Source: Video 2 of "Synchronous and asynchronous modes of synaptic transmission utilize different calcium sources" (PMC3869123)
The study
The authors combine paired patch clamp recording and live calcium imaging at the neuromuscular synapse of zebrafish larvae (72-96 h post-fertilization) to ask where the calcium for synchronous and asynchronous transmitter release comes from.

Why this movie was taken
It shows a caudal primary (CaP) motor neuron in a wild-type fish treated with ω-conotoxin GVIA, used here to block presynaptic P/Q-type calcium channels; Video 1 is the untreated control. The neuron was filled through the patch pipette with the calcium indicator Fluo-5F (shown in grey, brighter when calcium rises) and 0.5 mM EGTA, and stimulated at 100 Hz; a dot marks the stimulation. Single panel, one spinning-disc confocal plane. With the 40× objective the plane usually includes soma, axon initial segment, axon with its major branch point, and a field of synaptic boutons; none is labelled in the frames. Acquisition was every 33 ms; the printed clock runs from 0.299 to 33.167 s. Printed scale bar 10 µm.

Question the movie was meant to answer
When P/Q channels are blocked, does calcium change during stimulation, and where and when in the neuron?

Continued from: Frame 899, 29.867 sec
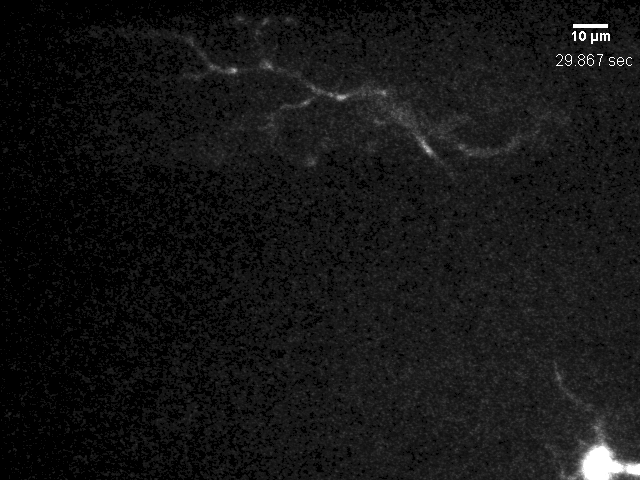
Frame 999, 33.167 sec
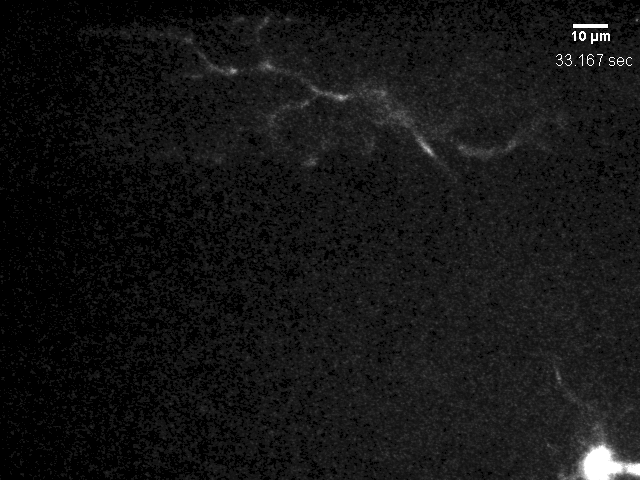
The CaP neuron is still in its slow recovery tail, and little changes over these last 3.3 s. About 13 s after the train, Fluo-5F fades slightly in the forked finer branch, while the two outer nodes and the branch-point core ease by only a few percent of their rise. These sites remain brighter than before stimulation, and the proximal segment is faint and steady. Calcium extrusion is probably working near its slow limit as EGTA, native buffers and perhaps mitochondria return calcium. A small focus drift or extra dye could also keep the apparent baseline up, and the movie ends before full recovery.

Overall, calcium rose despite the toxin. It appeared in the proximal axon within about 0.1 s of the train's start and crept up weakly in the distal axon from about 0.3 s. The main rise then swept outward from the branch point and reached the outer arbor after more than three seconds. That late, ordered front fits a propagating rise that does not need prompt P/Q entry at the boutons, though incomplete block, spared channels and stores cannot be told apart here.

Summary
A motor neuron's spikes normally open P/Q-type channels at its boutons, giving prompt calcium entry for synchronous release. In this ω-conotoxin-treated CaP neuron, Fluo-5F stayed low until the 100 Hz train, which ran from about 10.0 to 20.0 s. Calcium then rose in two ways. The proximal axon loaded within about 0.1 s and reached a plateau by about 11.5-12 s, and from about 0.3 s the distal axon and nodes crept up weakly with no front. A steep rise then travelled outward: the presumed branch point at 12.2 s, a branch node at 12.8 s, the outlying node at 13.3 s, probable small boutons at 13.1-13.5 s and the farthest branch by 13.8 s. The swellings peaked at 14.0-14.5 s and, with the fine branches, lost roughly a third to a half or more of their rise while stimulation continued; the proximal axon held its plateau to the end. After the train the proximal axon fell fastest, losing two-thirds of its rise in about 2 s. The arbor cleared slowly with no front and was still above baseline at 33.167 s.

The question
Yes: calcium rises during stimulation despite the toxin, first in the proximal axon and 2-4 s into the train as a front through the branch point and arbor (10.265, 11.387, 12.245, 13.103 and 13.499 s). Prompt bouton calcium is not seen. In the untreated neuron of Video 1, several bouton-like spots pass half of their rise within about 0.3-0.5 s of the train's start and the branch-point region follows at about 1.2 s; here the swellings wait more than 3 s. The toxin therefore seems to remove the fast terminal signal and leave a slower axonal one. This is one cell against another, few boutons are identifiable, and the low-affinity dye and EGTA could hide small entry. The weak early creep may be spared channels or incomplete block. The source of the front is not measured.

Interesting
1. The front moves at about 40 µm/s to the outlying node and near 100 µm/s beyond, too fast for diffusion and far too slow for spikes. It is probably a regenerative wave, relayed by stores or by channels. I am fairly confident in the order and speed within the arbor, less in whether it crossed from the proximal axon, because that stretch is faint. In Video 3, labelled TTX, calcium also spreads outward along the axon, over tens of seconds, so some such spread may not need sodium spikes. Ryanodine- or IP3-receptor block, or a calcium-free bath, would test the relay.

2. The signal declines during continued drive in the thin distal branches, not in the proximal axon. Failure of spikes to invade branches, local channel inactivation, store depletion or stronger extrusion in thin processes could explain this. The decline is fairly certain, its cause unknown. Recording soma voltage and muscle currents during imaging would help.

3. The brightest arbor sites lie at or near branching regions and remain brightest at 33.167 s. They could be clusters of channels, stores or mitochondria, or simply thicker axon holding more dye. Confidence is low. Ratioing against a calcium-insensitive dye and labelling ER and mitochondria would separate these.

